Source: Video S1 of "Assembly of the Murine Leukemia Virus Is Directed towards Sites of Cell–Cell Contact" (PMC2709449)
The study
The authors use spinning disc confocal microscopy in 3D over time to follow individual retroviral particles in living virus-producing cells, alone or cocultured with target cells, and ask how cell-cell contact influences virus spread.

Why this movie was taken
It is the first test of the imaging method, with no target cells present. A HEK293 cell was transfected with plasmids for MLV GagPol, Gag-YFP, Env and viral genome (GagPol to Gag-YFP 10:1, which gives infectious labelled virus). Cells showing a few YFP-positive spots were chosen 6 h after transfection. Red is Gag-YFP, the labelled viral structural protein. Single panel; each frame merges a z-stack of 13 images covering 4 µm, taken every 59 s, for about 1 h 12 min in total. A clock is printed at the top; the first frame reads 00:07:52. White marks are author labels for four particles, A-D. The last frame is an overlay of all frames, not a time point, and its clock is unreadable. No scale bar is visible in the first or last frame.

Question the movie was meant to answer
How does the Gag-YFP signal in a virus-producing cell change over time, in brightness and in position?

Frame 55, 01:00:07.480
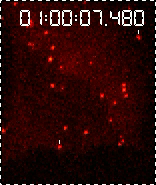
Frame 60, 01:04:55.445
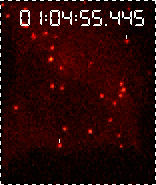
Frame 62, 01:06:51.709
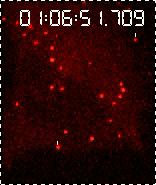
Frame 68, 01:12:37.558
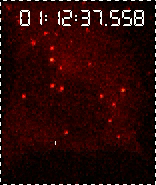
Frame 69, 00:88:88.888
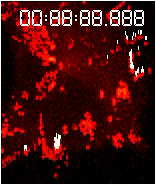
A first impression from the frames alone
A resident cell-body punctum moves to the margin in growing steps and then vanishes. A bright punctum that occupied the lower cell body for many minutes shifts toward the lower edge over frames 60-63, with the largest step last. It lies at the margin in frame 63 and is absent by frame 65. The particle that left the long straight trail behaved similarly: it crept toward this margin from about frame 8, moved faster by frames 22-24, and was followed by puncta at the edge. Together they suggest that some particles are carried outward before loss, either by membrane flow, an actin-rich edge or transport of an internal compartment. This would place some losses after a transit step instead of at the assembly site. The earlier identity of the lower-body punctum is uncertain because a cluster split and regrouped there in frames 33-40.

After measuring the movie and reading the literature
Virus spot jumps outward, then disappears
One bright virus spot made three ever-longer hops to the cell's lower edge and then vanished, but this happened in only one of eight checked losses and another spot sped up in the opposite direction, so it looks like the rapid movement before release that the authors already report, not transport to the edge.

The causal parts of this claim cannot be tested here: no membrane, actin or release marker, a merged z-stack, and one image a minute. What can be tested is movement.

The event is real. A Gag-YFP punctum that appeared and brightened over frames 11-15 stayed in the lower cell body for most of an hour. Over frames 60-63 it moved about 0.9, 1.6 and 3.1 µm to the lower margin and was gone in frame 64. The cell did not drift, neighbours stayed put, and brightness held until loss. Identity before about frame 41 is uncertain because puncta clustered. The reader's second example fails: the straight-trail particle crept without clear acceleration, met another punctum moving upward, and its loss is not shown.

I checked eight losses by eye. One of eight, this one, went from the interior to the margin and vanished. Two of eight showed clear growing steps before loss; the other is the authors' particle A, which moved the opposite way, from the margin over the cell body. Labelled B and D and one other particle were quiet at the end. Net displacement in the last three steps was outward in five and inward in three.

Across 15 automatic losses, outward velocity before loss exceeded random moments of the same tracks with p=0.15, 0.06, 0.03 and 0.21, depending on linking radius, while a planted half-pixel-per-frame bias would have been seen. Every radius leans outward, so a small bias is not excluded. Three coculture movies gave no robust bias, though one setting in S10 reached p=0.007 with a poor cell mask. A pooled speed-up before loss is strong at wide linking radii and absent at narrow ones. A deletion control did not reproduce it from linking error, so it remains open, but I do not call it general.

The best reading is a completed particle that became mobile and was then released or left the imaged depth, with the margin as an incidental endpoint. Movement and disappearance are seen; surface location and release are inferred. Actin or membrane flow and an internal compartment remain possible.

The source paper already says that 40% of disappearing particles lingered, 'often undergoing rapid movements prior to release', plots such tracks in Figure 2E, and describes particle A migrating to the dorsal face before vanishing. HIV-1 imaging that year used an abrupt velocity increase as a sign of release. Only direction toward the edge is unreported, and one track out of eight does not support it.

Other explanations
1. Directed outward carriage (membrane flow, actin) before loss, about 13%. For: track 28 (1 of 8 reached the margin from the interior); track 5 moved outward about 7 px over its last 3 steps (outward P=0.02; its speed was ordinary, P=0.24) but ended about 25 px from the edge; outward lean at all radii. Against: A, 25 and 84 inward; C and D were margin particles already; no robust support in S6, S7 or S10.
2. Intracellular compartment carrying Gag, about 10%. For: large jumps and puncta clustering in frames 33-41. Against: assembly-like appearance in place. No marker, not excluded.
3. Movement out of the imaged depth without release, about 9%. Fig 2C shows z migration of A; untestable here.
4. Two particles mislinked, about 2%: brightness and single-spot continuity oppose it.
5. Drift or codec artefact, under 1%.

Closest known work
PMC2709449 (source, opened): same movie; reports rapid movements before release and migration before disappearance. Left over: direction relative to the edge, which is not supported here.
PMC2766258 (Ivanchenko 2009, HIV-1; passages opened), nearest outside paper: abrupt velocity increase at the onset of phase III, random Brownian motion with about 100-fold higher diffusion, used as a sign of release; clear signatures were 'rare'; unreleased puncta at the cell edge can move collectively. Differs: HIV, TIRF, finer sampling.
PMC3386619 (HIV imaging review; passages opened): release inferred from motility change or disappearance, to be separated from endocytic uptake.
PMC2518865 (HPV on actin-rich protrusions; not opened, abstract only): directed movement of incoming virus.
Nothing clearly new remains.

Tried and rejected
General speed-up before loss: 3.27 against 2.15 px/frame at 12 px linking (p<0.001) and p=0.001 at 10 px, but p=0.63 and 0.89 at 8 and 6 px. Small radii cut out large steps, and a deletion control gave a mean last step of only 1.5 px with 90% of tracks ending at the true cut, against 5.0 px observed, so linking error alone does not explain the effect. By eye only 2 of 8 losses show it, so I do not claim it as general.
General outward bias: p=0.03 at 10 px and S10 p=0.007 at 9 px not kept, because neighbouring settings disagree.
Automatic losses not all real: track 19 is particle A continuing; track 78 is a faint spot in a crowded cluster and was left out of the eye-checked set.
Automatic tick-guided positions of A in frames 44-48, 56-57, 60 and 65-66 are contaminated by the white mark.

